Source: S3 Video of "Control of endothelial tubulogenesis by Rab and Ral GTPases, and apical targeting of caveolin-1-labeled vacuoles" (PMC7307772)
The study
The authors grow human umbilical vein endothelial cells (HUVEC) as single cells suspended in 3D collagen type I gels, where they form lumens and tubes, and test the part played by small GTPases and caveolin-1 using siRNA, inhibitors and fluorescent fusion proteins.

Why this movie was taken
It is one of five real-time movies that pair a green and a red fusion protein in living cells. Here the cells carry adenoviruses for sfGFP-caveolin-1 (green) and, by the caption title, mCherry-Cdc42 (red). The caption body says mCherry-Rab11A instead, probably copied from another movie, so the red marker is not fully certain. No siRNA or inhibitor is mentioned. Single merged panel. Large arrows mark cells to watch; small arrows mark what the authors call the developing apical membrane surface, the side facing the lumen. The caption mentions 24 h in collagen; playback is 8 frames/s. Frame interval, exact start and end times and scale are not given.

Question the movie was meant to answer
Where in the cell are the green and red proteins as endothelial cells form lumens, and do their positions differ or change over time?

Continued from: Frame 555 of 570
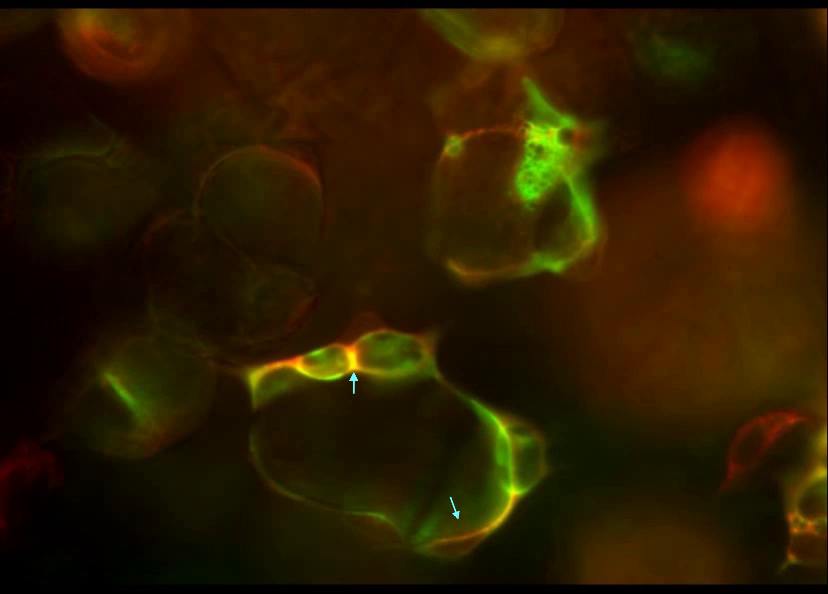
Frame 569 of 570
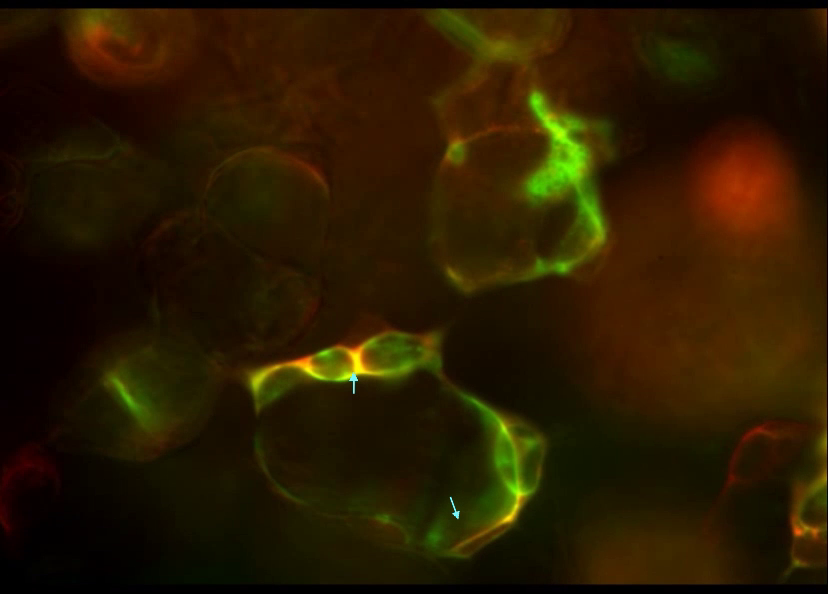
The system ends with the shared lumen still open and its walls flattening, while the upper cell keeps remodelling. There, the caveolin-1 mesh swings steadily toward the side wall and becomes continuous with the rear spike, which thickens into a blunt, caveolin-1-rich process. The small dark vacuole beside the mesh fades, through closure or loss of focus. The mesh still moves as one mass, probably by contraction, with no visible delivery of caveolin-1 to the thin, partner-bearing far wall.

In the right arrowed cell, the slit chamber reappears as a narrow, caveolin-1-lined lens, so it had not been lost. The pocket behind it narrows, and the partner-bearing wall below straightens into two close lines, consistent with cytoplasm or a compartment compressed by the lumen.

The left septum persists with strong overlap. Overall, caveolin-1 favours many lumen-facing and vacuole membranes, and the partner favours outer caps and junctions, but the separation is partial and changeable.

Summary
Single endothelial cells in collagen build lumens by opening fluid compartments inside themselves, enlarging them and joining some across cell boundaries. At frame 1 the cells are mostly round, with caveolin-1 in caps or at the rim. By frames 73–217 large compartments, probably vacuoles, fill the arrowed cells; caveolin-1 outlines them and a septum divides each cell, while partner-rich cytoplasm is squeezed into caps and pockets. A large space then expands between the left cell and its faint neighbours, one of whose compartments shrinks away, and by frame 289 caveolin-1 forms a sheet along it. Meanwhile the lower right cell reaches out to a caveolin-1-poor neighbour, and by frame 345 the two have drawn into a compact pair. Between about frames 390 and 406 the wall between the large space and the right cell's upper chamber recedes quickly to its base, probably by opening and retraction, leaving one shared lumen in this plane. By frames 465–569 the right cell's lower chamber flattens into the lumen wall, while the left septum survives. The upper cell moves its caveolin-1-rich mass around another compartment, from one side wall across the far wall to the opposite side. Real durations are unknown because the frame interval is not given, and time may have been skipped near frame 297.

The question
The movie answers this partly. Caveolin-1 moves from caps (frame 1) to compartment edges and septa (frame 217), then to lumen-facing sheets (frames 289–465), including membranes the authors mark as apical. The partner favours outer caps, pockets and junctions. Their positions therefore differ and change, but incompletely: they overlap at the left septum and the right cell's rim, and a marked stretch of wall carries much partner at frame 569. The partner lines rims and vacuole walls, as in the study's other movie titled for Cdc42, and unlike the patches beside the lumen in its Rab11A movie, so Cdc42 is more likely but not proven. Earlier fixed-cell work placed Cdc42 at or beneath the apical surface (PMC4728208), which the outer-cap signal here does not simply match. Saturated early caps, unequal expression, edge-on membranes and rising out-of-focus light limit any measure of enrichment, and vesicle delivery is not resolved.

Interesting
1. The left septum persists while a nearby wall disappears, so fusion may be selective. Persistence is clear; opening of the wall is moderately likely, because its sharp line recedes with a bright tip, but a blurred band leaves an out-of-plane remnant possible. Fast 3D imaging with a membrane marker and a fluid dye loaded into one compartment would show whether contents mix.

2. The right cell's lower chamber flattens from an ellipse to a caveolin-1-lined lens as the shared lumen persists (frames 465–569). Lumen pressure may squeeze it, or fluid may leave it. Flattening is fairly certain; its cause is not, and rotation could contribute. Volume imaging, puncturing the lumen with a laser and a membrane-tension probe would help, with caveolin-1 knockdown testing whether caveolae buffer the stretch.

3. The upper cell's caveolin-1-rich mesh of small vacuoles travels around its compartment as one mass to the opposite wall, leaving thin, partner-bearing wall. Cell-body movement along the lumen could thus be mistaken for protein redistribution. Coherent movement is fairly certain; contraction as its cause is a guess. Nuclear and actin markers, photoconverted caveolin-1 and acute myosin inhibition would test this.

